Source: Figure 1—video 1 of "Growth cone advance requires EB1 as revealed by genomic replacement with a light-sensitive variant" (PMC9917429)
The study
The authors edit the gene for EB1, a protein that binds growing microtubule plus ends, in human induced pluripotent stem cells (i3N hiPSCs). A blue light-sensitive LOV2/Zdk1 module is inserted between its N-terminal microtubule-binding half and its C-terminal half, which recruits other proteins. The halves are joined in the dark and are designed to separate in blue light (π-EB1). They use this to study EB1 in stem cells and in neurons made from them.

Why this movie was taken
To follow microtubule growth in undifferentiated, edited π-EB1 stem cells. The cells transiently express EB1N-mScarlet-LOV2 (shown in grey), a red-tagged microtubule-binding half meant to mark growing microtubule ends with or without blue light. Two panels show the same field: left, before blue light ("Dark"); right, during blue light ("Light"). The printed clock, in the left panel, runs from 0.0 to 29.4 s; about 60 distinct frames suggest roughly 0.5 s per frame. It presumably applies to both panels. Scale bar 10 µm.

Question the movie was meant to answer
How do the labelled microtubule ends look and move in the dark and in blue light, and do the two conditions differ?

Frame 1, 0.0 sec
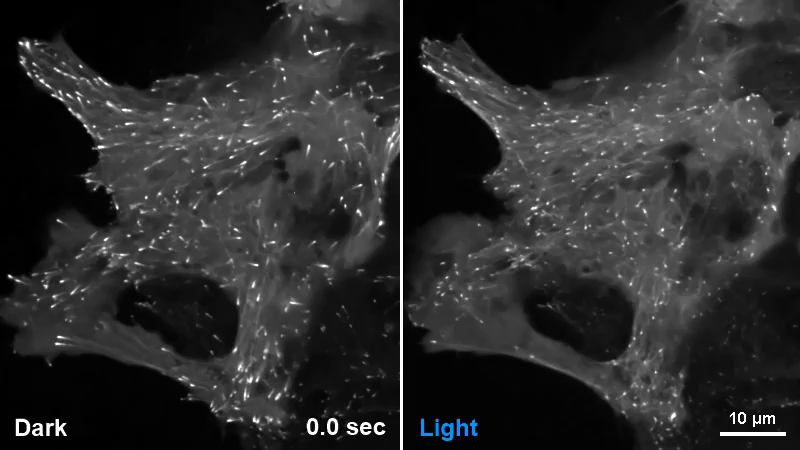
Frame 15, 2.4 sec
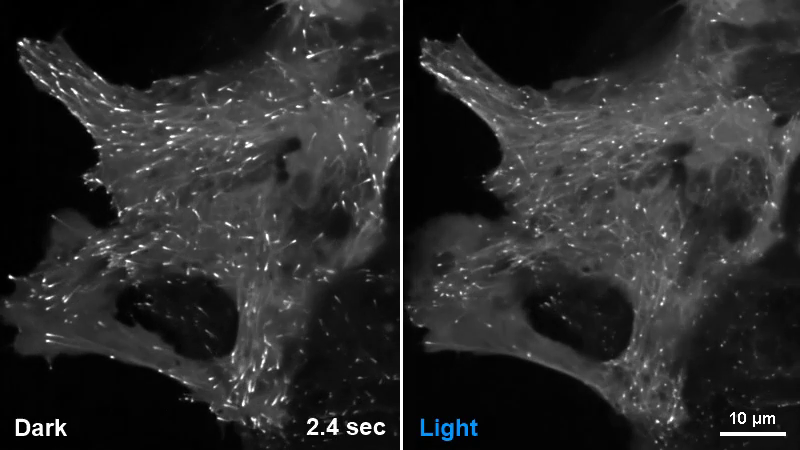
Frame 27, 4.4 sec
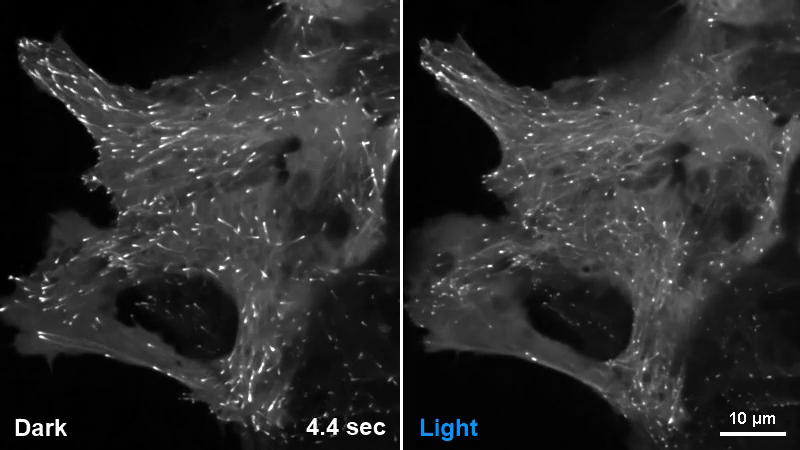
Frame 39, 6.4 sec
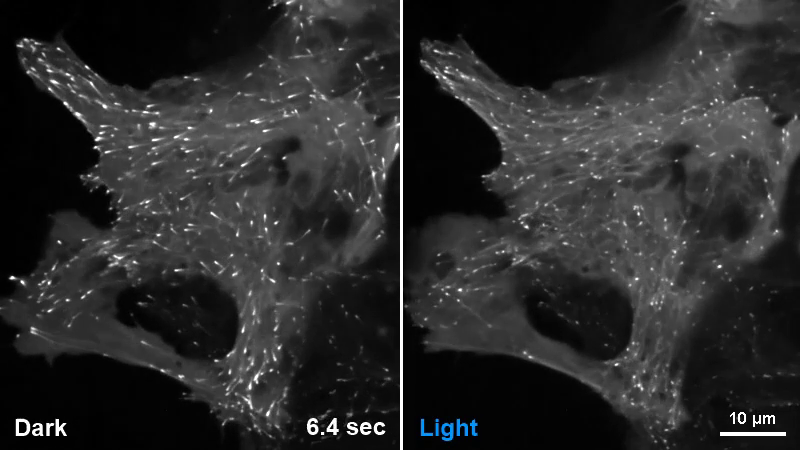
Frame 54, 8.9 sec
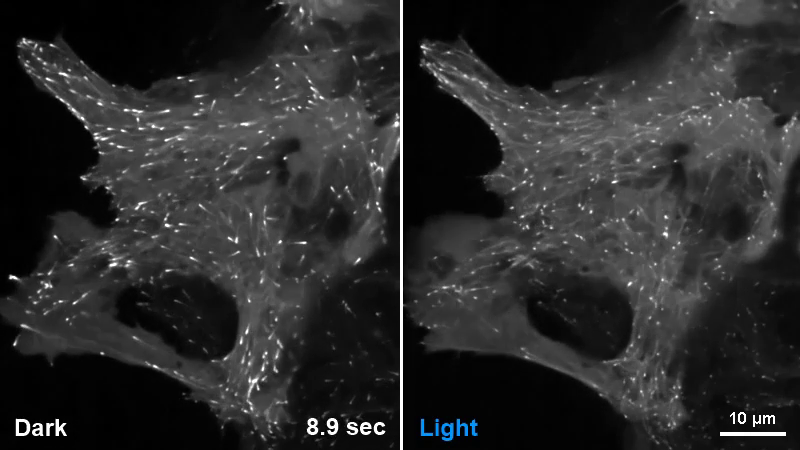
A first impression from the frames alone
Ends keep EB1N but grow at about half speed, already at the first light frame and without drift or recovery. Seen: in light, labelled ends are compact and advance at about 0.2 µm/s, against a dark median near 0.4 µm/s. The difference is present at 0.0 s and stays flat to the end. If the halves have separated as designed, end recognition survives while tubulin addition slows across the field. The flat time course suggests a new steady state reached before the recording began, not progressive photodamage. Loss of recruited growth promoters is the obvious inference. Altered EB1N dimerization, or a direct effect of blue light on growth, is not excluded. No light-insensitive control or recovery is shown.

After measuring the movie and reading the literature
Microtubules grow slower when EB1 is split
In the one filmed field of stem cells, microtubule ends in blue light keep the EB1 front half but advance at about half to two-thirds of their dark speed; the paper already measures this slowing with an unedited control, and its figure suggests the light sequence starts well after switch-on.

What cannot be tested here comes first. This movie does not image release of the C-half, shows no dark recovery, has no clock on the light panel, and is one field. Cause and onset time therefore rest on the paper's other data.

The slowing itself is clear. Straight tracks advance at a median 0.360 µm/s in the dark and 0.217 in light. Across three thresholds and three filters the light/dark ratio is 0.51-0.64, and 9 of 9 regions are slower each time. It survives dimming the dark comets, changed linking gates and a doubled frame step. The straight filter inflates absolute speeds, more in light; all-track medians, 0.29 and 0.15, are steadier. Light speed is low from the first frames and flat (slope -0.003 µm/s per 30 s, CI -0.028 to 0.019).

Ends stay labelled. Counts are similar at a loose threshold and lower in light at a strict one, because light comets are dimmer. At matched speed their width is equal in 3 of 4 bins, so slow growth can explain much of the compactness. Their brightness is lower in 4 of 4 bins, which slow growth alone does not explain; bleaching, focus or display scaling might. Fewer tracks are straight (44% against 76%) and more segments are nearly stationary (21% against 12%).

The first reader's timing needs narrowing. Figure 1I labels what looks like this field 'Light (30 to 50 s)', so the light sequence probably starts well after switch-on. 'Already at the first light frame' then says nothing about onset speed. A steady slowed state within the sequence is supported.

The reader noted no light-insensitive control. The movie has none, but Figure 1J has one: 7 unedited cells slow slightly (p=0.032), whereas both edited clones, 9 cells each, slow strongly (p<0.001). A small direct light effect is thus not excluded; it is too small to be the main cause there. The C-half leaves ends within about a second. Tubulin-labelled neurons, free of the EB1 reporter, also grow more slowly in light, though these are another cell type. Which lost partner matters is inference.

This field's fall, 36-49%, exceeds the roughly 25% fall in clone medians read by eye from Figure 1J; cell choice or tracking filters may differ, untested.

The nearest paper opened is the source, which states and plots the result. Regional flattening, my earlier extra, failed a robustness test (4 of 9 settings) and is dropped. What remains unreported is the flat speed over 29 s and dimmer comets at matched speed in one field. Confirmed, known, low interest.

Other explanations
1. Direct blue-light effect or phototoxicity: about 0.04 as main cause. For: small drop in unedited cells (p=0.032, n=7, about 1 µm/min by eye). Against: edited clones fall about 4-6 µm/min; speed is flat over 29 s.
2. Dim comets, bleaching or tracking bias: about 0.02. For: light comets are dimmer, and the straight filter inflates light speed. Against: dimming dark comets does not slow them, all gates agree, and panel mean grey changes only 2-3%.
3. Different frame interval in light: about 0.03. For: no clock on that panel. Against: Fig 1I uses 3 s intervals in both and my 3 s projections look similar, by eye only.
4. Altered EB1N binding or dimerization: about 0.1 as contributor. For: light comets are dimmer even at matched speed, 4 of 4 bins. Against: Methods name the reporter EB1N-mScarlet-I-LZ-LOV2, and LZ is presumably a leucine zipper (inference). Not tested.

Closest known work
PMC9917429 (source; opened, read in passages): the same slowing, apparently the same field, plus the unedited control. Left over here: flatness over 29 s and comet brightness at matched speed.
van Haren et al. 2018 (not opened; guessed id not in the open collection; searches 8, 11, 24 did not return it): the source cites it for the same attenuation in interphase cancer cells.
PMC6398475 (abstract opening only): EB signal at ends correlates with assembly rate in vitro, so slower ends should be dimmer; no optogenetics.
PMC8284659 (abstract opening only): Eb1 and XMAP215/Msps promote each other at growing ends in axons; genetic rather than acute.

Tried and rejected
Regional flattening of speed in light, my earlier novel case: tested and withdrawn as not robust; light variation is lower in all 9 settings but the interval excludes zero in only 4 of 9, three of them all-track settings that include stationary spots. My earlier statement that compactness mainly follows from slower growth is narrowed: width is equal in 3 of 4 speed bins, but brightness is not. Gradual onset within the light sequence: absent. Drift, saturation, threshold, linking gates, frame step and comet dimming do not remove the slowing. Pair-distance counts are qualitative; autocorrelation was not used because the static background is stronger in light. The figure file was not in the sandbox, so matching Fig 1I to movie frames by pixels could not be done.

